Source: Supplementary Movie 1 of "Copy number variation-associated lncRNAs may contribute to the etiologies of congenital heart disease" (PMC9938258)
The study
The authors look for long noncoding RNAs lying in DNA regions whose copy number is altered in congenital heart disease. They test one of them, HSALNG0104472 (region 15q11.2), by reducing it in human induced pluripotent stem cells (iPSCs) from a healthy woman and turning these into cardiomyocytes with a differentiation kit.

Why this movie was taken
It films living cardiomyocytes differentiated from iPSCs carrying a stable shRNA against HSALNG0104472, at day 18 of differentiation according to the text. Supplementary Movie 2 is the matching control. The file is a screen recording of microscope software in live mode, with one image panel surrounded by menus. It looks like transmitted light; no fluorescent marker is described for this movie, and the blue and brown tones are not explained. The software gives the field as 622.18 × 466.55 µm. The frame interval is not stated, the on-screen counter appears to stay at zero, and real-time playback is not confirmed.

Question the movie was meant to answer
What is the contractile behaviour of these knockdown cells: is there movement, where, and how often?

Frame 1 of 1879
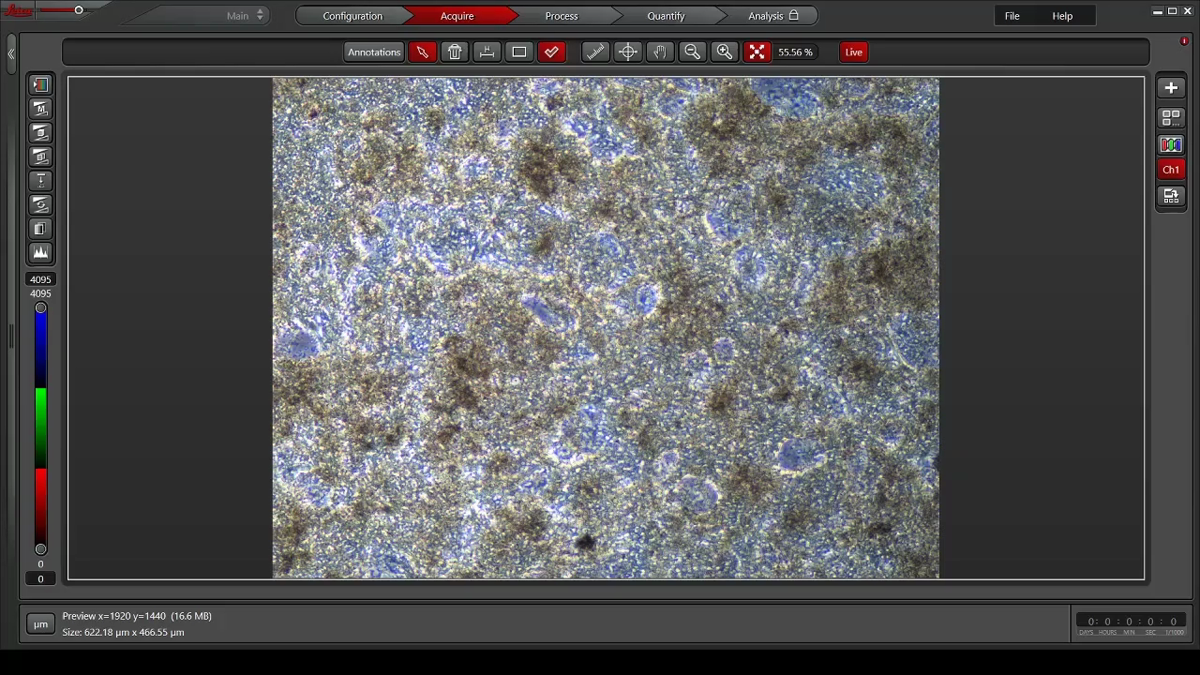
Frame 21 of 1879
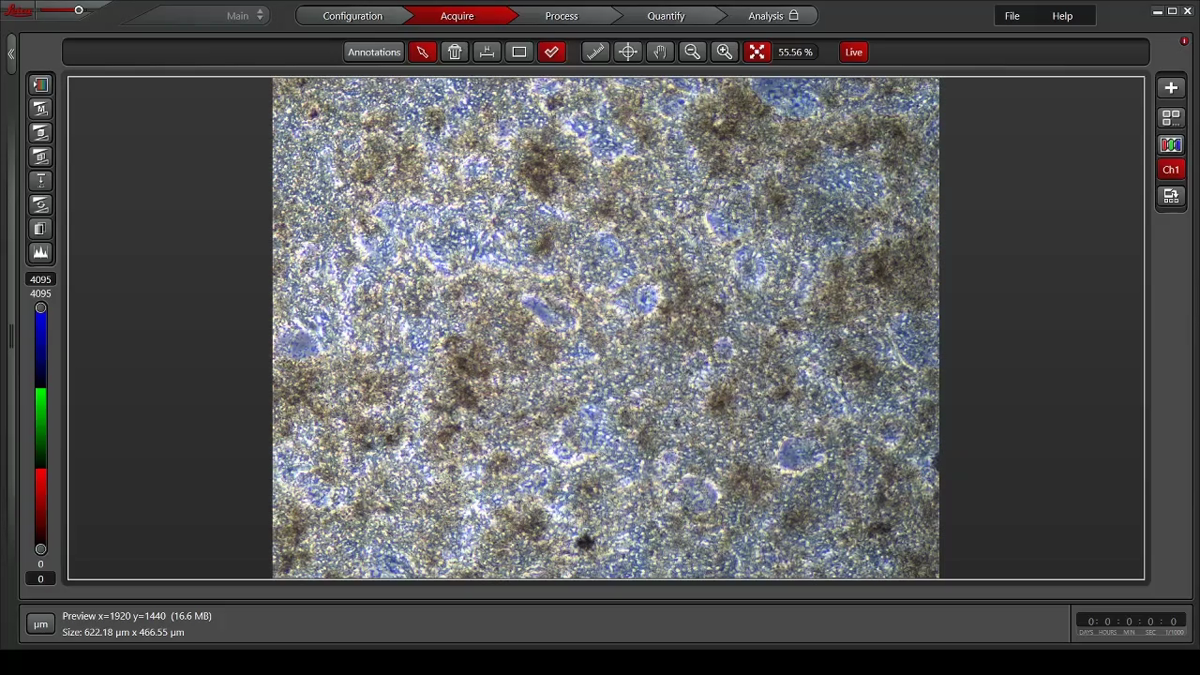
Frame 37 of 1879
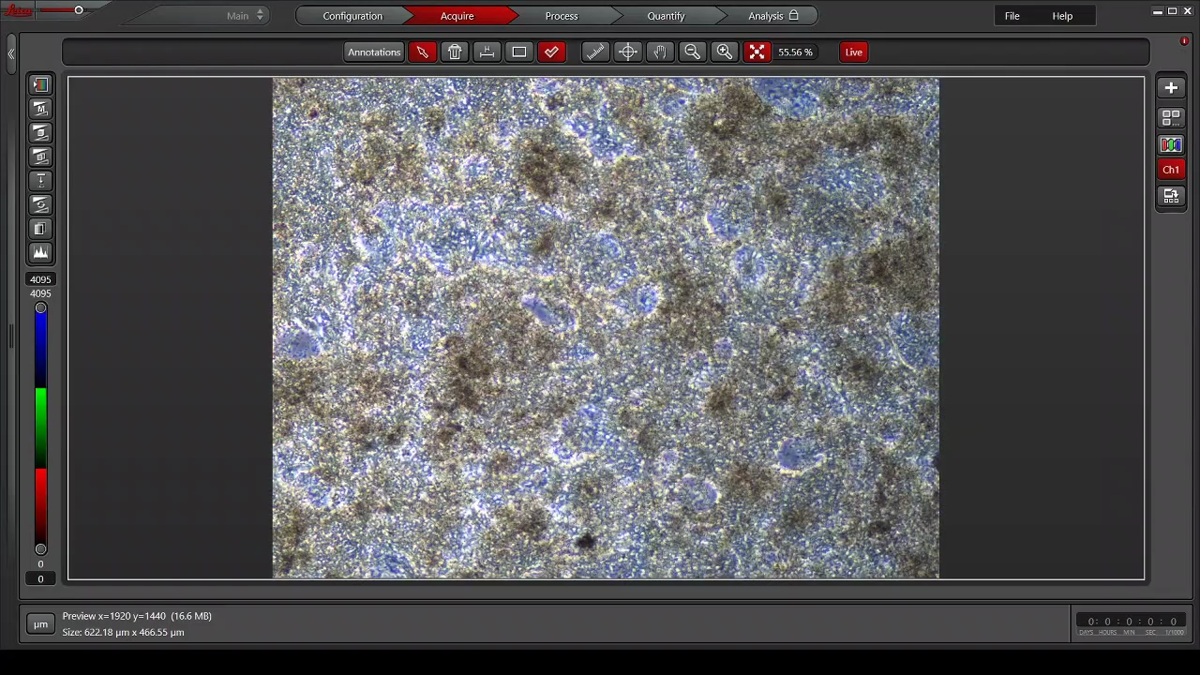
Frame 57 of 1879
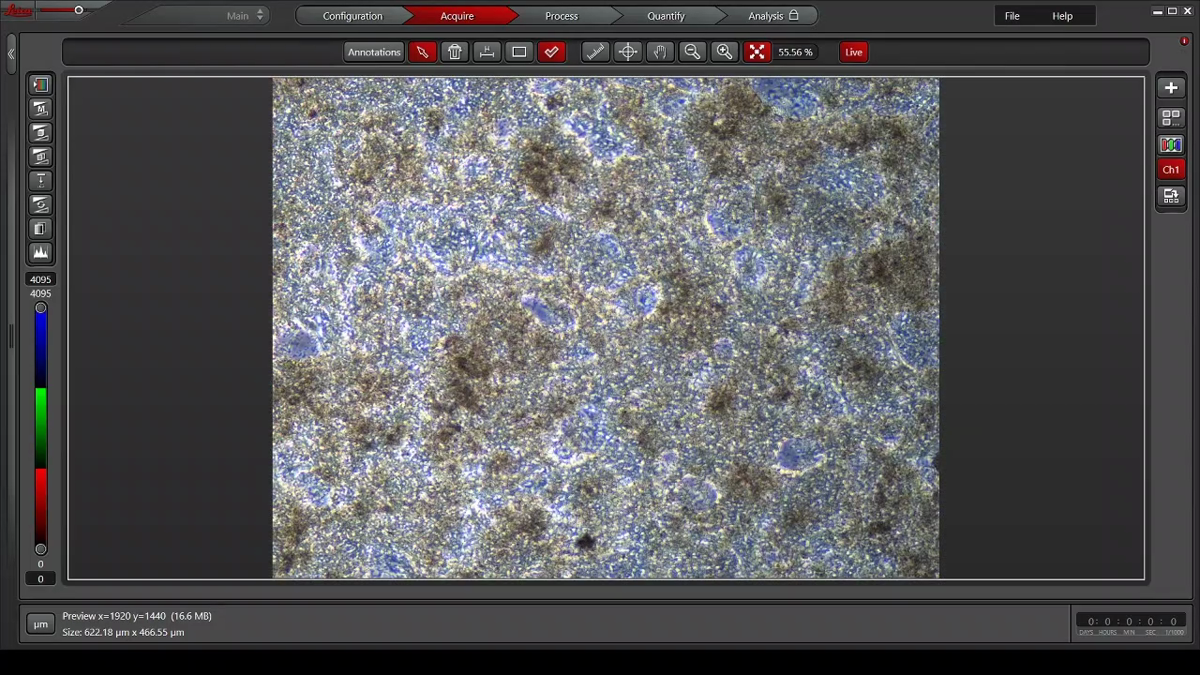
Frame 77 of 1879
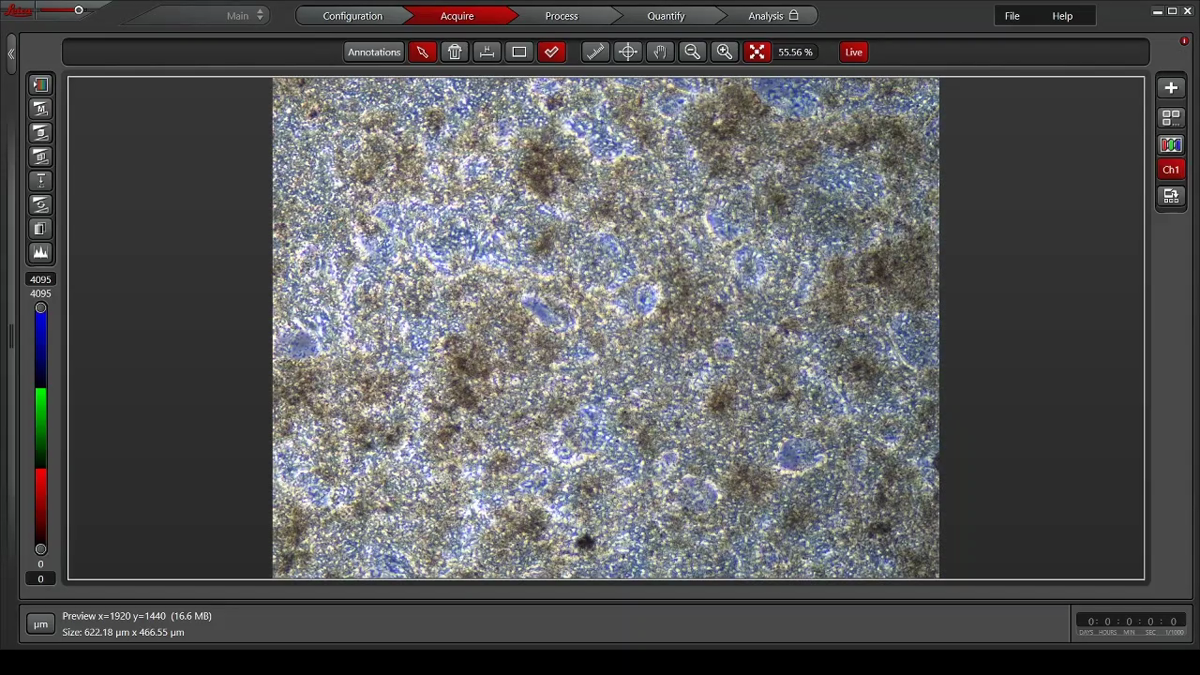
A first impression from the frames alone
One knockdown contraction outlasts the control's entire beat cycle. The notes measure each knockdown patch as more than half shortened for about half of a 75.5-frame cycle, or roughly 38 frames. The control repeats every 32.5 frames. If both files have the same frame rate, the slow beat is not just a longer rest between normal contractions: each contraction is itself prolonged. Known causes include a long action potential, slow calcium removal, slow cross-bridge detachment and cooling. A uniform stretch of every phase by about 2.3 would instead point to temperature or recording speed, so the shape of the cycle can test the explanation. Knockdown as the cause is only a hypothesis.

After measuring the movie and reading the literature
Knockdown heart cells contract longer, not just slower
In the one knockdown film every measured squeeze of the heart-cell sheet (22 of 22 beats in three spots) lasts longer than a whole beat of the one control film, because the cells stay short and let go slowly; with one unpaced film each, why this happens, and whether the knockdown causes it, is untested.

Heart muscle can beat slowly by resting longer between normal contractions, or by making each contraction longer. The paper reports only the rate: 24 beats a minute in the knockdown, 57 in the control. The first reader proposed that the contractions themselves are long. In these two films they are. Why is untested: there is one culture per condition, no pacing, no stated temperature, no voltage or calcium.

I tracked both films by optical flow and converted motion to local strain. The knockdown repeats every 75.6 frames, the control every 32.5. Tissue stays more than half shortened for longer than 32.5 frames in 22 of 22 knockdown beats at each of three spots in two patches, and in 0 of 34 control beats at each of three regions. By block the count is 33 of 34 against 0 of 117. Medians are 36-38 frames against 15-18. The landmark distance gives 37.6, and injected contractions of 15 and 37 frames came back as 15.2 and 37.2.

The headline is true but flattering: like for like, contraction is 2.1-2.6 times longer, about as much as the cycle (2.3). Shape says more. In the strongest blocks shortening is x1.2 while relaxation and hold are x3; over all moving blocks the figures are x1.6, x2.8 and x3.1. A wrong playback speed would stretch every phase alike. The pattern is a majority: shortening is stretched less than the cycle in 24 of 34 blocks, relaxation more in 26, hold more in 30. The single strongest block relaxes only x2.3-2.5 slower. An independent check of camera timing worked only in the control, although both files share keyframe spacing and 30 frames/s reproduces the paper's rates.

At 30 frames/s the contraction lasts about 1.25 s against 0.5-0.6 s. Published interval dependence of repolarisation would add about 0.2 s, and normal single cells at 22-26 beats/min spend 1.4-2.1 s at rest. Carrying voltage and single-cell data over to this sheet is inference.

Long action potentials, slow calcium removal, slow thin-filament release, cooling, poor differentiation and out-of-step patches all remain possible. Cardiomyocyte qPCR shows only GATA6 significantly reduced and tests no calcium or channel genes; the weak troponin staining comes from a transient silencer, not this line.

Nearest opened paper: PMC3984432, the same timing in normal cells. What is left as new is a kinetic description of one film that the retrieved text and opened figures do not give. Impaired relaxation is itself well known.

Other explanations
1. Different playback/capture speed: about 5-7%. Against: non-uniform phases, paper's rates match 30 fps in both, same keyframe spacing. For: camera refresh was readable only in control (0.359 per frame or an alias), not in knockdown; the paper's counts may come from the same files.
2. Cooling of the knockdown dish: about 15%. For: cold slows pacemaking and lengthens relaxation more than shortening (established knowledge); no stage temperature in the passages read. Against: shortening only x1.2-1.6.
3. Ordinary rate dependence: certainly contributes, sole cause about 20%. For: the CD50 ratio (2.1-2.6) is near the period ratio (2.32), and the control starts its next beat soon after relaxing. Against: Fridericia-type scaling predicts x1.32, Bazett x1.52; the control spends a larger share of its cycle near rest (21% vs 11%), which weakens the idea that its relaxation is cut short.
4. Mechanical coupling: about 10-15% as main cause. Out-of-step patches tug on each other and strain spreads slowly (control about 47 frames over 510 µm; about 0.3 mm/s at 30 fps, inferred). All spots are in one coupled sheet, so they are not independent.
5. Tracking or sinusoid artefact (50% duty by default): excluded by the 15-frame injection and the asymmetric waveform.
6. Different cell mix or poor differentiation rather than a direct effect on contraction: compatible with the best reading (Fig. 8b,c), though those panels use a transient silencer, not the stable shRNA filmed here.

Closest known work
Nearest: PMC3984432 (opened): video timing of contraction, hold, relaxation and rest in 13 normal hiPSC cardiomyocytes. Same measurement; there slow cells lengthen rest (0-30 ms hold), here hold and relaxation are long. Differs: single cells, no knockdown. Left as new: only this kinetic description of the HSALNG0104472 film, n = 1 culture.
PMC9938258 (opened): same movies; rate reported, duration not found.
PMC5140066 (opened): field-potential duration vs interval in hiPSC-CM sheets; electrical, not motion.
PMC7511828 (opened): paced hiPSC-CM sheets, faster relaxation at higher frequency, contraction starting at several sites; same confounds, no gene knockdown.
PMC11457505 (opened): TNNI3-mutant hiPSC-CMs, prolonged calcium decay and impaired relaxation at 1 Hz; same outcome type, different gene, paced.
PMC12441175 (opened): TCAP knockdown, weaker and SHORTER contractions (0.58 vs 0.82 s); weak does not imply long.
PMC4771667, PMC7664051 (not opened; listing): long-QT hiPSC-CMs with prolonged repolarisation.

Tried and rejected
- Camera-refresh jitter as a common clock: works in control, no clear line in knockdown; inconclusive.
- 'Control hardly rests': dropped; its near-rest share is larger than the knockdown's (21% vs 11%).
- A rotor in the control: phase winding -1 in mid-movie but 0 at start and end; not claimed.
- Tracking-mode jump in control near frames 350 and 1580: fits use only samples between about frames 400 and 1520.
- Knockdown transient near frame 1429: excluded.
- First joint flow run did not finish the control; rerun in a check.
- Whole-displacement traces: nearly sinusoidal and direction-dependent; local strain used instead.

